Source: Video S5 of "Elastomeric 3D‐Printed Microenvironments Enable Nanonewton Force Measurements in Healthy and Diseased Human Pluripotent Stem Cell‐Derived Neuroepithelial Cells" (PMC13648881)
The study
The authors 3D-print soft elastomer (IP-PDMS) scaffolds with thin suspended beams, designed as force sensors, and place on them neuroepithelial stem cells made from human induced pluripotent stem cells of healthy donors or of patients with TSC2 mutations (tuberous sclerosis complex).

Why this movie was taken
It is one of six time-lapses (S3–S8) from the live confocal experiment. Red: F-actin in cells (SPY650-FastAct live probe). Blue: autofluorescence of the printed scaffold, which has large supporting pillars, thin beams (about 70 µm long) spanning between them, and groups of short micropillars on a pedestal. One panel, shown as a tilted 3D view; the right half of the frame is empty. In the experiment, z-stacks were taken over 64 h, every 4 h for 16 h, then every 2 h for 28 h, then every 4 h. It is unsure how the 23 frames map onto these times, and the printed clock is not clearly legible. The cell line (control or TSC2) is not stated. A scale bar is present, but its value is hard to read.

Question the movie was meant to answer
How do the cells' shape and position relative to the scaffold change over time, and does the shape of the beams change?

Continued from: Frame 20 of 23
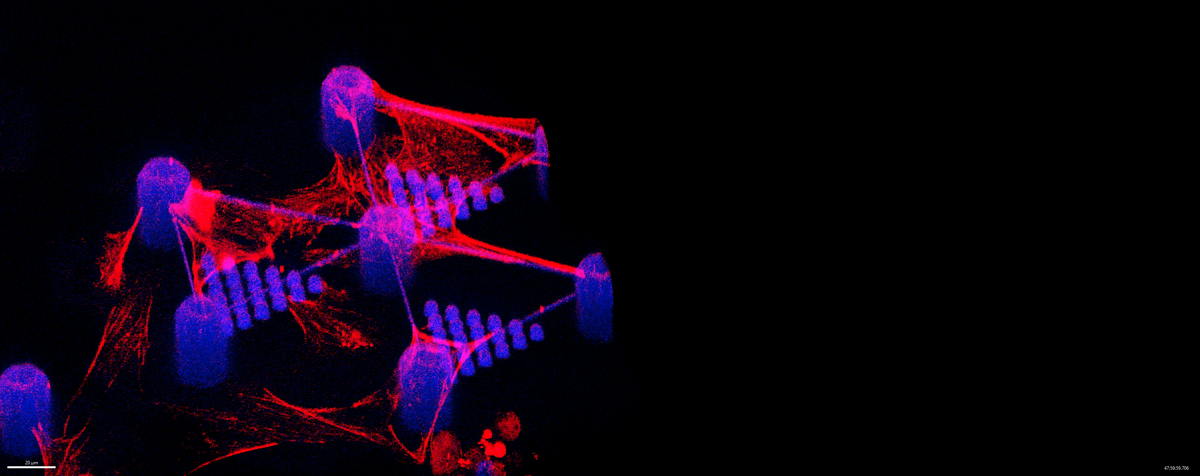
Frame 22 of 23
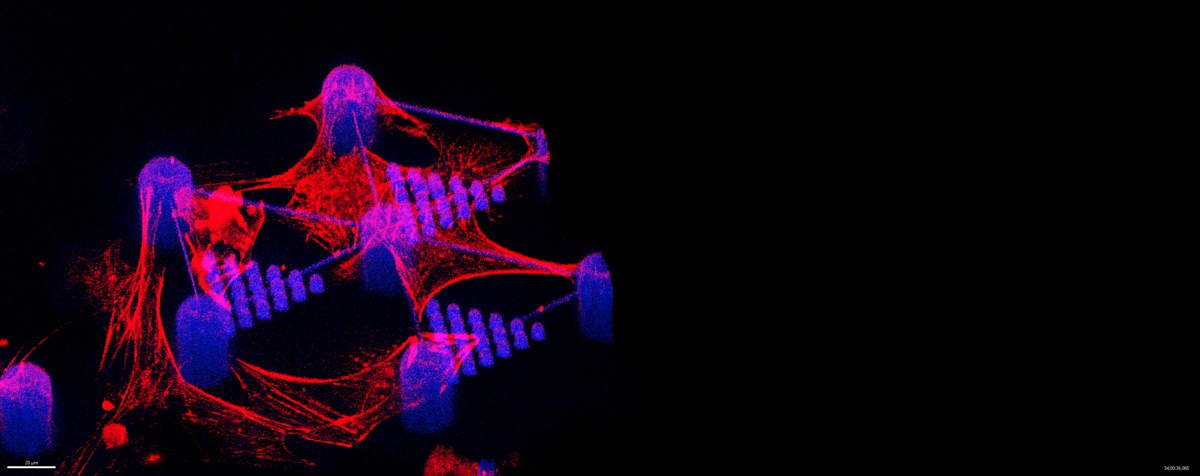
The cells now divide the scaffold between larger, well-anchored spans over 6 h. The sheet along the beam to the right pillar first sends a small web onto the beam leading to the front pillar, then extends nearly to its end. The old cable is gone, and the sheet becomes a triangle rimmed by a smooth, concave F-actin cable, probably because actomyosin tension is now shared among three anchors. Seen from above, the beam to the front pillar bows about 1.3 µm and the one to the far post about 0.8 µm toward it, while the beam it straddles straightens, as expected when pulls on its two sides balance. A cell spanning a corner at the front pillar probably adds to the first bend, and bows the beam to the right pillar about 1.6 µm.

The back sheet keeps its outer-beam bundles at first, then loses most of them. F-actin concentrates in a dense mesh between the back and central pillars, with a process reaching outward. The outer beam is straight before and after.

The left sheet contracts into a lobed, actin-rich mass, perhaps rounding or blebbing. On the base, bundles lengthen into a nearly continuous network climbing the left pillar and curving to the front pillar, suggesting cells aligning along shared tension; cell boundaries remain unresolved.

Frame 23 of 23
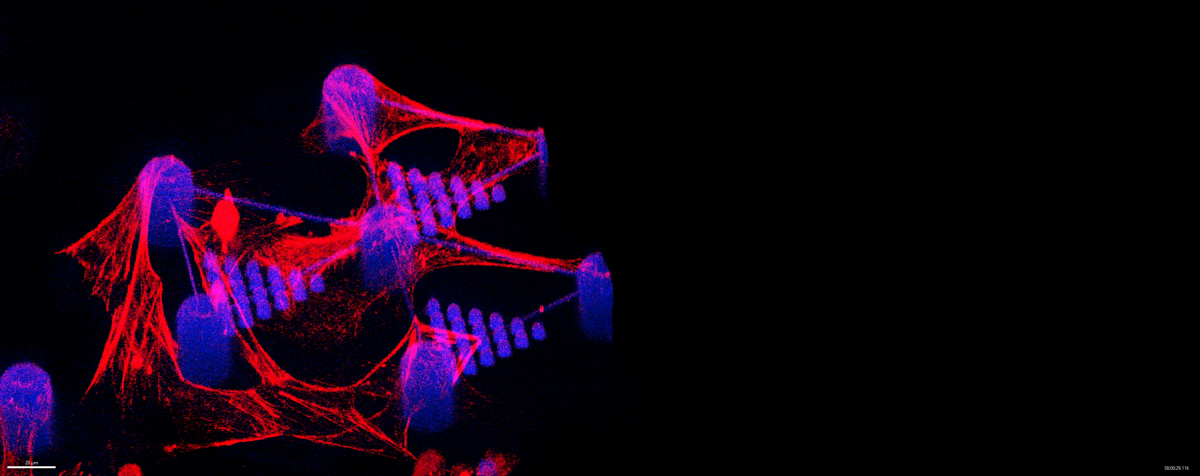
The cells end the series still exchanging anchors, over 4 h by the clock. The left sheet's lobed mass collapses into a compact, F-actin-dense spindle by its beam, tapered at both ends. It has probably lost most of its adhesions and contracted around the few that remain; mitotic rounding or early death cannot be excluded.

The back mesh clears from the gap toward the left pillar. F-actin regains the outer beam to the far post and the beam to the central pillar, around an opening with smooth, concave edges, and both beams bow inward again by about 1 µm. A re-formed suspended sheet thus bends the same two beams in the same direction as before. A new sheet spreads from the central pillar toward the left micropillars, perhaps from the same mesh or the neighbouring sheet. The triangular sheet beyond the central pillar withdraws most of its lower part, and the beam to the front pillar partly relaxes, to about 0.8 µm; the cell at the front pillar keeps the adjoining beam bowed.

At the left pillar, thick bundles now cap the top and fan outward, while base strands reach the left micropillars, spreading the network's tension over more anchors. Cells reshape by tens of micrometres while beams move one or two, but those small bends follow the cells.

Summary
Human neuroepithelial stem cells pull against adhesions on pillars and beams, probably with actomyosin; each lost or gained anchor redirects tension, reshapes the cell and changes which beam bends. The printed clock runs from 0 to 58 h. At 0 h, F-actin marked only scattered foci and a low trail behind the left pillar. By 12 h a contractile-looking band had formed at that pillar, and by 22 h (frame 7) a sheet between two beams, one already bowed by about 0.9 µm. By 32 h (frame 12) a second suspended sheet hung at the back pillar. From 34 to 46 h cells swapped anchors between successive frames, and the outer back beam bowed to about 2 µm at 42–44 h before straightening by 46 h. From 48 to 58 h a new sheet grew from the central pillar, F-actin on the base became a network reaching several pillars, and the left sheet contracted into a compact spindle. FastAct brightness also rose on bare scaffold, so shape is better evidence here than intensity.

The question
The movie answers both parts. Cell shape and position change throughout: sparse foci (frame 1), suspended sheets (frames 7, 12), a right-pillar cell (frame 15) and broad, multi-anchor networks (frames 22–23), with attachments often lasting only hours. Beam shape changes too, by up to about 2 µm on free spans of about 70 µm, and reversibly. The outer back beam was straight until about 30 h, bowed slightly at 32 h, was straight at 36–38 h, bowed to about 2 µm at 42–44 h, straightened at 46 h and bowed about 1 µm again at 58 h. The front-left beam bowed about 1 µm at 20–26 h and 1.5 µm at 40 h. The companion view from above confirms these and shows late bends of 1.3–1.6 µm near the front pillar that this tilt largely hides. Bends point toward the spanning cells, and a beam without a sheet stayed within about 0.2 µm of straight. Forces need the beam stiffness, vertical deflection was not measured, and TSC2 effects cannot be judged.

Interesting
Suspended sheets bend beams, while thick cables often do not. The back sheet bowed both its beams inward (frame 17), yet a heavy F-actin band alongside the outer beam left it straight (frames 20–21), and the cable near the central pillar passed behind its beam (frames 16–20). Geometry probably matters more than F-actin amount: a sheet pulls sideways, a parallel cable loads its ends. I am fairly confident. Laser cutting, or inhibiting myosin II while tracking beams in 3D, would test it.

The outer beam stayed bowed when most of the sheet had left (frame 18) and straightened only by frame 19. Thin retraction fibres may have held it, or the elastomer may recover slowly. Minute-scale imaging with a membrane label, or pulling an empty beam, would separate these.

The back sheet repeatedly left and regained the outer beam (frames 12–23). Retraction fibres or deposited matrix may guide its return; memory is speculative. Live fibronectin or laminin labelling and freshly coated beams could test this.

Late on, a long base network formed while the left sheet collapsed into a spindle (frames 22–23). The network could be cells aligning through junctions; the spindle could be lost adhesion, mitosis or early death. My confidence is low without boundaries or nuclei. N-cadherin, nuclear and caspase reporters would separate these.

